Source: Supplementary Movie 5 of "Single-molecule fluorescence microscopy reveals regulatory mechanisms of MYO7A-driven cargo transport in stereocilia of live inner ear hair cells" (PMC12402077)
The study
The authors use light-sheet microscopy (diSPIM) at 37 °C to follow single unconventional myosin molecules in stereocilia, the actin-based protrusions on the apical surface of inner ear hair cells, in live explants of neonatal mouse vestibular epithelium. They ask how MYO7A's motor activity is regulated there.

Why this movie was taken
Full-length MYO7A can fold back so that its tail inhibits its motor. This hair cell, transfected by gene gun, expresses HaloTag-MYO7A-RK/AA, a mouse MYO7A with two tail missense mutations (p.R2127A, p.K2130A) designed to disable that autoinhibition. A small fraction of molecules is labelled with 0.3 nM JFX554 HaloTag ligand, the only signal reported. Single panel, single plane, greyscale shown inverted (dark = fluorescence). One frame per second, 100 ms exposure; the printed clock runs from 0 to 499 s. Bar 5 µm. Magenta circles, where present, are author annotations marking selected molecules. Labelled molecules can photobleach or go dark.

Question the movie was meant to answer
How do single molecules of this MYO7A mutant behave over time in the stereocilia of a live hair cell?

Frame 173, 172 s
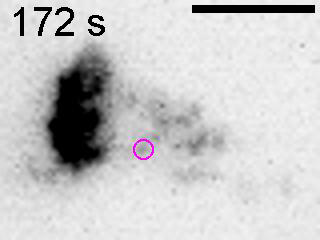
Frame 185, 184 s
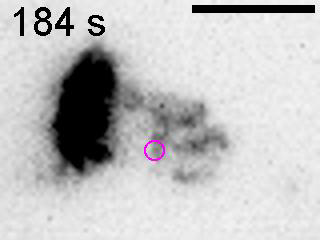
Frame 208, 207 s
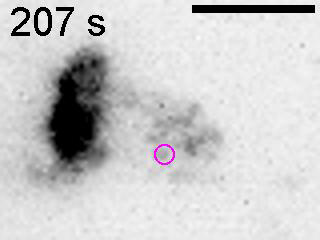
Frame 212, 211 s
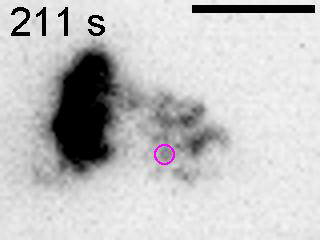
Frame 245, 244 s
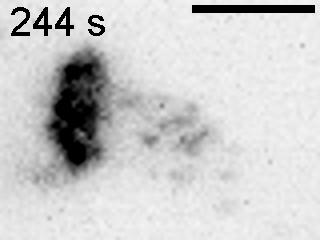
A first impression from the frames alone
All three candidate tipward runs seem to set off from one small entry zone where MYO7A lingers first. Seen: weak signal lingers beside the cell body from about 120 s before run 1 (129 s). Run 2 starts at about the same place at 284 s. A diffuse spot holds there from about 394 s and goes out as run 3 sets off at 453 s. By eye the starts agree within a few tenths of a micrometre, about the size of the tissue drift, although run 3 then follows a different line. Inference: one stereocilium base, or the rootlet/cuticular plate edge below it, may act as a loading site where MYO7A waits, then binds actin and leaves. If so, entry may limit transport as much as autoinhibition does. Caveat: puncta are easiest to see and circle in this dim gap, so detection bias could create the clustering.

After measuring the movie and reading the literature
Motor waits at stereocilium base, then walks tipward
In one hair cell, one MYO7A spot freed of self-inhibition sat still at the base of the stereocilia for nearly a minute and then walked toward the tips; one of the other two marked runs followed a shorter wait, but three runs cannot show a special entry zone.

MYO7A must get from the hair cell body into a stereocilium before it can carry anything to the tip. The first reader proposed that all three marked runs of an activated MYO7A start at one small loading zone where molecules wait first. The wait is real for one run and probable for a second; the zone is not established.

The evidence against the zone comes first. There are three runs in one cell. Runs 1 and 2 overlap, but run 3 follows a separate line 0.3-0.4 µm away. Of 14 lasting spots at the base, 3 ran and 11 did not, one of them inside the run zone. The origins span only about 0.33 µm, a grouping with a probability of 0.04-0.07 by chance, and the zone was chosen after looking. Test spots added to the movie were found well in the lower base after 120 s, but poorly above the run zone and very poorly in the first 115 s, so missed starts are possible there. Runs also have to emerge at the edge of the saturated body.

The wait is clearest for run 3. A spot appeared at about 394 s, stayed within about 0.06 µm for some 58 s, and vanished as a moving spot of similar contrast rose beside it. Without any time smoothing, one peak moves from (119,128) at 452 s to (138,135) at 459 s with no gap. It covers about 0.65 µm in 4 s, quick for this mutant but within its plotted range. A second molecule starting nearby by coincidence has roughly a 13% chance from track rates alone, and less given the continuous path. Run 1 follows a 9 s wait in the same automated track; run 2 has only a weak 10 s signal. That these are single molecules bound to actin at the taper is inferred; no marker shows it.

In Supplementary Movies 3 and 10, with other constructs, starts lie on several lanes and along the shaft. One of five Movie 10 runs clearly follows a still spot, but that construct is tethered to actin.

The source paper's kymogram shows two runs on one line from the root; the passages and figures I examined do not analyse start sites or waits. Recruitment at the protrusion root before a run is described for Myo10 in filopodia (PMC5077179). What is left is one well-measured MYO7A example suggesting, but not showing, a start-up step after autoinhibition is removed. Whether entry limits transport is untested and needs many wild-type and RK/AA cells with an actin marker.

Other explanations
1. Image geometry: runs become visible only at the saturated body edge and only in stereocilia in the light-sheet plane. Explains the shared edge and few lanes, not the still spot. 0.75 for the clustering part.
2. Chance clustering: P 0.04-0.07, post hoc, 3 runs. Not excluded.
3. Detection or annotation bias: injected spots were found as well or better at y 136-172 than in the run zone after 120 s, which argues against bias on that side; at y 112-118 detection was poorer, and before 115 s very poor, so bias is not excluded there. 0.3.
4. The still spot bleached and another molecule started: a new nearby track in a 6 s window has about 13% chance from the track rate, but no gap is seen and the single peak moves step by step with similar contrast. 0.12. Hand-offs among all tracks (11 against 3.5 expected after time shifts) show mainly that the tracker breaks tracks; this is not specific evidence for waiting.
5. Focus or brightness flicker: bundle brightness varies, but contrast was measured against flanks and the peak relocates. 0.05.
6. Entry limits transport as much as autoinhibition: entry and failure rates in wild type are needed and cannot be measured here. Not supported.

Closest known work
PMC5077179 (opened by keyword passages), Myo10 in HeLa filopodia: single molecules are 'often recruited at the base or root of the filopodium', which 'may act as a funnel where M10 is activated and recruited', then move processively. Same: MyTH4-FERM myosin held at the protrusion base before a directed run. Left as new: a case with MYO7A in a hair cell bundle, with a wait of about 58 s in one run.
PMC12402077 (source, opened): the same runs; no waiting or entry-site analysis found.
PMC7835385 (abstract only): a binding protein activates and dimerises fly myosin-7a in vitro; possible reason for waiting, not tested here.
PMC8352590 (abstract only): DdMyo7 recruited and activated at the cortex before filopodia form.

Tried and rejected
One common start point: rejected, run 3 uses another lane. Waiting as special to the run zone: rejected, 11 of 14 basal spots did not run and one of those lay in the run zone. Drift as cause of the agreement: correction changes separations little. Detection bias as sole cause: weakened below the run zone, not excluded above it or before 115 s (this corrects the first version of this report). General hand-off test: positive (11 against 3.5) but confounded by broken tracks, not used. Movie 7 traces uninterpretable; Movie 3 traces contaminated by neighbours. Checks failed on code errors and were redone.

